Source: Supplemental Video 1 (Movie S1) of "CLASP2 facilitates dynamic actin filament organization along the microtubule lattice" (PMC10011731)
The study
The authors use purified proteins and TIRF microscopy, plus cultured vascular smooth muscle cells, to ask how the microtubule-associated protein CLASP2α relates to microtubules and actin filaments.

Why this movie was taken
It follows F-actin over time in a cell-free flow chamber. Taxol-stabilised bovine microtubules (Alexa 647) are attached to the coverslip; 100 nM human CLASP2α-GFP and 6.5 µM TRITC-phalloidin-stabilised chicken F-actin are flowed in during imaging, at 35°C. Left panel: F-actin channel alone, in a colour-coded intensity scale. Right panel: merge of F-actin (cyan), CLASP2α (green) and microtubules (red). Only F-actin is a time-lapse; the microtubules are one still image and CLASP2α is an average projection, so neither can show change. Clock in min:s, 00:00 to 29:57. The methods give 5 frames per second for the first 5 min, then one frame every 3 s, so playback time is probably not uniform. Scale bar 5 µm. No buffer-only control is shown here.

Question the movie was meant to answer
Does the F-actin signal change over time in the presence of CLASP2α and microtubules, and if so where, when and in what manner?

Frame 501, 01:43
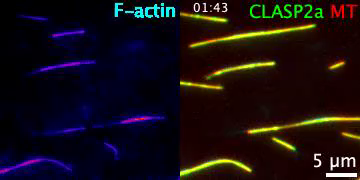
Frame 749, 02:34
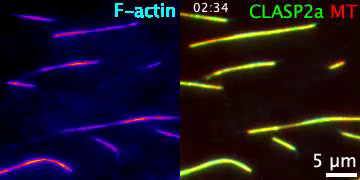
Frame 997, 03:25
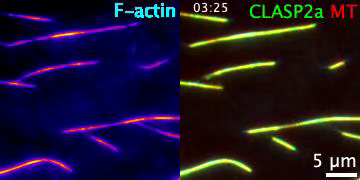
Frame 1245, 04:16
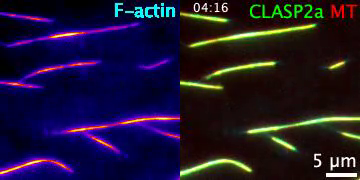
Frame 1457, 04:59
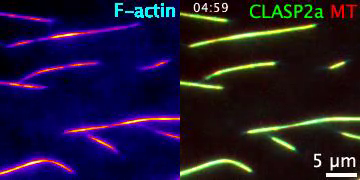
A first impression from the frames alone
An overhanging filament reaches a bare microtubule before actin builds up there. Seen: at 01:55 and 02:06 a dim tail from the near end of the arched microtubule bends across the gap and ends in a small brighter patch on the neighbouring microtubule, which has no other clear actin. By 02:18 the neighbour carries actin, and its brightest spot lies at or very near that contact and stays bright through 04:16. This puts the bridge more than a minute earlier than the notes do. Inference: a tail may hand capture from one microtubule to the next, either by zippering onto the new lattice or by locally raising the chance that further filaments dock. Alternatively, an independent filament landed nearby, or that spot is rich in CLASP2α. There is only one example here.

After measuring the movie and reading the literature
Actin strand touches neighbouring microtubule before it fills
In one event, a loose actin strand from one microtubule touched a bare neighbour about 17 seconds before actin covered that neighbour, but the strand stayed in place and the new actin most likely landed separately, so whether the strand helped is untested.

The causal claim cannot be tested in this movie. It would need docking times and positions on many bridged and unbridged microtubules, and there is one bridged neighbour. The measurements available do not favour it: that neighbour filled late among nine, and the only timing clue failed a control.

What is seen is sound. Pre-formed actin filaments land on fixed microtubules coated with CLASP2. Until frame 537 the gap and neighbour are dark. At frame 541 (about 01:51) a faint tail extends beyond the arched microtubule and ends in a small patch on the neighbour. It stays for about 17 s. The published 2-minute panel of Fig 2A shows the same tail and patch.

The neighbour then brightens along about 4 µm within a few seconds, nearly evenly. The strand remains, so in this one case it did not peel off and zip down. The paper already describes stepwise landing. The total rise is larger than first landings elsewhere, so more than one filament, or settling, is likely. The bright spot at the contact is at first roughly the old patch plus the new layer; it gains later steps and stops standing out by about 04:45. A filament this long would touch the patch in at least half of random placements.

At frame 625 the contact and strand brighten one kept frame before the rest of the lattice, which could mean capture at the contact. The same timing test on 11 other landings found at least 5 with one or more kept frames between neighbouring image blocks. Video coding, or ordinary laying down of a filament, can therefore produce it without a bridge.

Related hand-off does occur with growing actin. In Movie S2, two bridges lie down on bare lattice (frames 34-35 and 74-75), while at least one other stays stretched. Fig 3A brackets the first without comment. Fig 1 and Supplemental Fig S1 show the landing assay only at fixed times and cannot order events.

Nearest outside work is Gas2L1, where an actin filament lands and zippers onto one microtubule. What is left as new is small: one unremarked bridge, in the stabilised-actin assay, that precedes filling of its neighbour. A separate landing across it is most likely (about 0.75); guidance by the bridge is possible but has little support.

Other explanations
1. A filament is caught first at the contact, then lies down. For: frame 625. Against: 1 event; similar staggering in at least 5 of 11 landings without this bridge. One of these, MT13, spreads over about 3 s, so end-to-end laying down may need no bridge. Probability about 0.13.
2. The bridge itself zippers onto the neighbour. For: 2 events in Movie S2. Against here, 1 of 1: the bridge persists and the layer is far brighter than the patch. Probability about 0.07.
3. Patch and bridge are compression artefacts. Against: the Fig 2A panel. Probability under 0.03. Compression does limit fine timing and edges.
4. The spot is CLASP2-rich. Against: r = -0.24, -0.08, -0.39 with CLASP2. Weak evidence, as CLASP2 is a near-saturated average; not excluded.
5. Bridging raises docking in general. Untested; the single case is late rather than early.

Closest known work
PMC10011731 (source, opened): bridges and stepwise landing, but no ordering of bridge and filling.
PMC6831992, Gas2L1 (opened), the nearest other paper: a stabilised actin filament lands on a microtubule and its unbound part then zippers on. Differs: one microtubule, no bridge.
PMC4421749, tau (opened): zippering between microtubules and growing actin; no hand-off between two fixed microtubules in passages read.
PMC12402178, anillin (opened): actin recruited to fixed microtubules; no hand-off in passages read.
Checks returned no paper on a bridge raising docking on a second microtubule; only keyword passages were read.
Left as new: one unremarked bridge with stabilised actin that precedes filling of its neighbour. Its causal role is not shown.

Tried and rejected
- Contact-first brightening as evidence of templating: control run across 11 other landings, at least 5 stagger too.
- Slow spreading from the contact: not seen beyond that.
- Bridge consumed by zippering: not seen here; the same inspection finds it in Movie S2.
- Panel misregistration: 0.1 px. Whole-field refresh: no spike at either event.
- CLASP2-rich site: no positive correlation.
- Earlier docking on the bridged microtubule: no.
- First script failed on syntax, rerun in a check. The automatic mask caught clock digits (labels 1-4), ignored.

